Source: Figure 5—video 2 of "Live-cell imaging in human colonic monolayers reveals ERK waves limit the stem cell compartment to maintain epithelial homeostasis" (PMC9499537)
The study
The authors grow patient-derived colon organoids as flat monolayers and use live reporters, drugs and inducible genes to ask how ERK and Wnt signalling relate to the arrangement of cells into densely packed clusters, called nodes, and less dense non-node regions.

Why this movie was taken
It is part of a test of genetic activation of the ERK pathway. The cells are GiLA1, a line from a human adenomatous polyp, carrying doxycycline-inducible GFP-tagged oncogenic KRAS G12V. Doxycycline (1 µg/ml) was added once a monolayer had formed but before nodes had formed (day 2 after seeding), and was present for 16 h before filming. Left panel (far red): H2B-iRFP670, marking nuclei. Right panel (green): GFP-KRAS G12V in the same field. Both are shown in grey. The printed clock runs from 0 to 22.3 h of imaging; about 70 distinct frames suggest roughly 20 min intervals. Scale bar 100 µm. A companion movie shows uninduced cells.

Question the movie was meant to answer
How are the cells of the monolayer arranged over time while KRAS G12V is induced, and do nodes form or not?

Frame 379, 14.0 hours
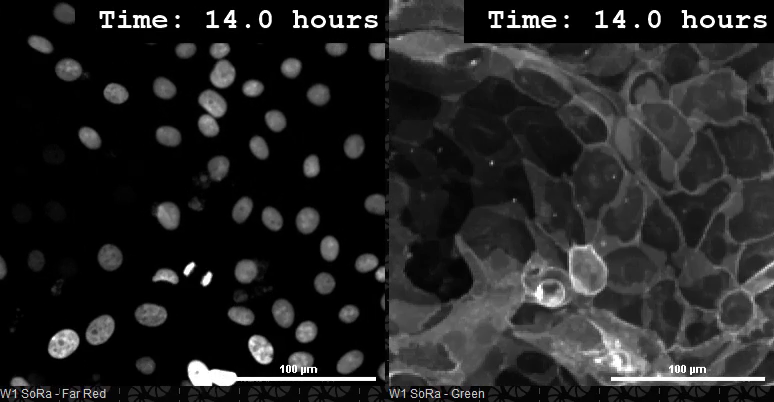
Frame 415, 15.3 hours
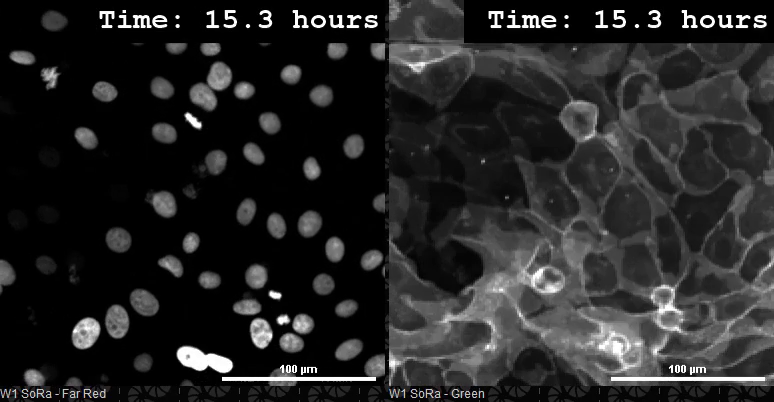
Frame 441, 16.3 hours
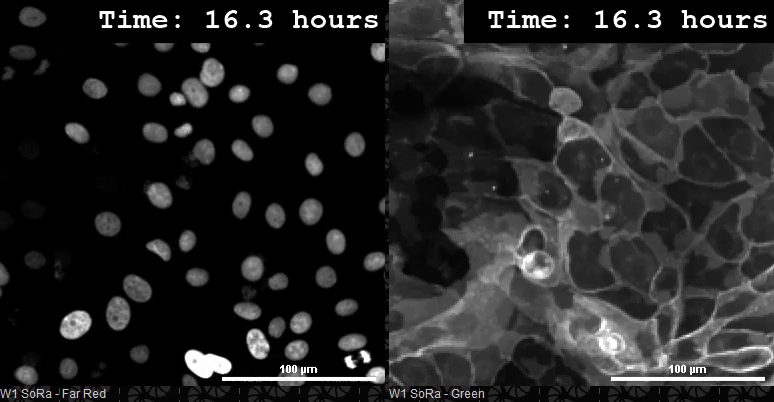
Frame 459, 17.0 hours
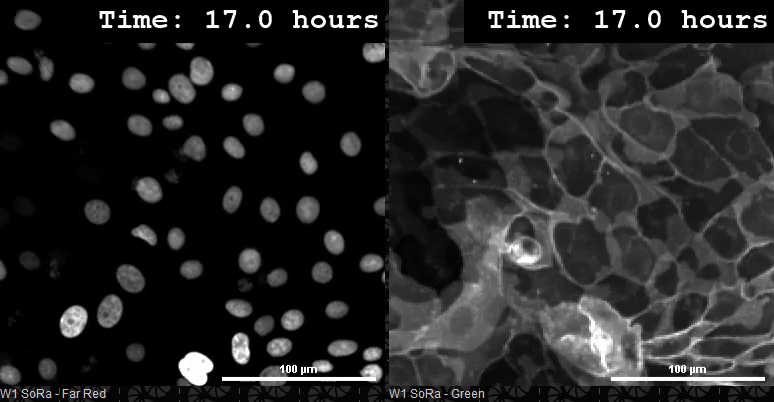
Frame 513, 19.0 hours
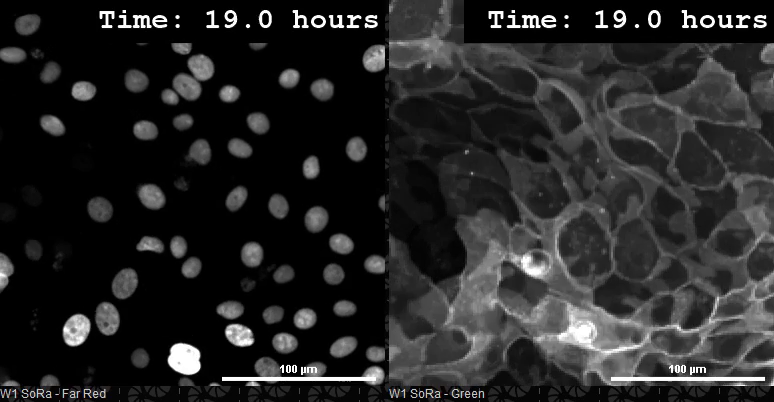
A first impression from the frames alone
Sheet movement and mitosis die down together without crowding. Frames show nuclei often moving about 8-20 µm per hour until about 16 h. From about 17.7 to 22.3 h the nuclear pattern is almost preserved, with only a few µm per hour of movement, and no condensed chromatin is visible after 17 h. Nuclear count and spacing do not clearly rise, so ordinary density-driven jamming or contact inhibition is a poor fit. Inference: divisions may fluidise the sheet, so fewer divisions slow flow, or rising KRAS signal may cause cell-cycle slowing together with stronger adhesion or spreading. Medium depletion, phototoxicity or reduced stage drift could also explain it.

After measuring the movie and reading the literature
KRAS-expressing gut cell sheet slows without crowding
In the one filmed field of human colon polyp cells making mutant KRAS, cells gradually stopped shifting past their neighbours over 22 hours without becoming more crowded, but the slowing did not follow the timing of cell divisions, and its cause was not tested.

What cannot be tested comes first: there is one KRAS-induced field, no replicate, no ERK or cell-cycle readout and no division block. The slowing is measured; its cause is not.

The first reader saw movement and mitosis fade together after about 17 h without crowding. The quieting is real in this field. Whole-field shifts contaminate raw speeds, so I measured motion relative to neighbours. Of 39 nuclei followed across 17 h, 29 slowed and 10 did not; of 17 followed from the first 6 h, all slowed. Median relative motion over 1 h falls from 5.1 to 2.3 um. Counts, spacing and nuclear area are nearly constant and H2B does not bleach, so crowding and fading are poor explanations. The decline is gradual: a line fits better than any single step, with only a small extra drop after 17 h (3.2 versus 3.9 um/h predicted).

Mitosis does not track it closely. Of 23 mitoses, 17 fall before 8 h, none in 8-12.5 h, six by 17 h and none later. The first lull moves as fast (5.2 um/h) as the burst after it (5.0); only the last lull is slower (3.2). Pairs far from any mitosis also slow. A sheet-wide link is not excluded, since the fastest period also has most divisions.

KRAS build-up is possible: GFP doubles as motion falls. But GFP rises little after 10-12 h, and late on, cells in brighter surroundings move more (rho 0.46 and 0.52; confounded by position).

The uninduced companion still divides late and slows 20% at 1 h lag, against 55% here. At 2 h lag the contrast nearly disappears, 32% against 39%, and the two end alike. It is also two to three times denser, so not a matched control. Relative motion fell by 28-43% in the three other movies opened, two of which became denser. Part of the slowing may therefore be generic. Debris, a crude proxy for deaths, drops after 8 h, but creeps back late when motion is lowest, so fewer death-triggered ERK waves is only a guess.

Figure 5 and its supplement do not plot motility; the text uses this movie only for node absence. Slowing of maturing sheets is known, nearest PMC7404176. What remains new is one instance at constant low density under KRAS. Matched, replicated induced and uninduced fields would decide whether KRAS matters.

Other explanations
1. Divisions fluidise the sheet, about 0.12 as main cause. Decisive test (block mitosis) not possible. For: the fastest period has the most mitoses (17 of 23 in 0-8 h, 6.69 um/h), the slowest none (3.21 um/h); the uninduced sheet keeps both dividing and moving. Against: the 8-12.5 h lull with 0 mitoses (5.16 um/h) equals the burst with 6 (4.99); pairs more than 50 um from any mitosis also slow, 4.56 to 2.28 um (only 73 early pairs, and this excludes only local effects).

2. KRAS build-up causes adhesion, spreading or arrest, about 0.23. For: field GFP doubles (28.8 to 58.9); slowing is larger than in the uninduced field at 20 min and 1 h. Against: GFP rises only 12% after 10-12 h while slowing continues; brighter surroundings go with FASTER motion late (rho 0.46, n=43; 0.52, n=42; spatially confounded; no relation before 12 h); contrast with uninduced nearly vanishes at 2 h lag (-39% versus -32%); nuclear area unchanged; the paper reports more mitoses at 16 h (Fig 5D).

3. Medium depletion or phototoxicity, about 0.15, not separable from ageing here. For: slowing in every movie opened. Against: uninduced cells in a movie with the same layout and clock still move and divide late. Dose and feeding during filming not established.

4. Density jamming, below 0.05: spacing flat; the denser uninduced sheet moves more late at 1 h (3.51 versus 2.28 um), though not at 2 h in the last bin (3.74 versus 4.08).

5. Stage drift, below 0.03 for relative motion.

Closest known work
Nearest opened: PMC7404176 (passages). MDCK monolayers slow progressively over days as they mature. Same: a confluent sheet slows with time. Different: density rises, junction markers measured, no KRAS, not colon. What is left as new here: slowing at constant low density in one KRAS-induced human colon field, without mechanism.

PMC9371707 (opened, passages): confluent or quiescent keratinocyte sheets are nearly static and fluidise on serum-induced exit from quiescence. Same: cell-cycle state linked to flow. Different: opposite direction, serum trigger.

PMC11234024 (not opened; search opening only): endogenous oncogenic KRAS raises proliferation and motility in RPE-1; opposite sign.

PMC9499537 (source, opened): apoptosis-triggered ERK waves move cells.

Leads from memory, not found in checks and so untested: cell-cycle-dependent active stress in epithelia; density-independent slowing by maturing contacts.

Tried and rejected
- Phase correlation alone: dominated by translation and jitter.
- A step at 17 h: a line fits better than any single step.
- Local effect of mitosis: excluding pairs within 50 um leaves the slowing.
- Spacing: looser packing went with faster motion before 12 h (rho 0.35-0.48), about 0 later.
- GFP correlation returned NaN in a check (empty windows); recomputed in a check.
- Tracker check: the same code reads sustained 1 h motion late in the uninduced movie (3.5-3.9 um).
- Not run: neighbour exchanges, apoptosis onsets, full mitosis tally in the uninduced movie, localisation-noise floor (would matter most at 20 min lag).
- Cannot be run on these files: division block, ERK or cell-cycle readout, medium refresh, light-dose control, replicate induced fields.

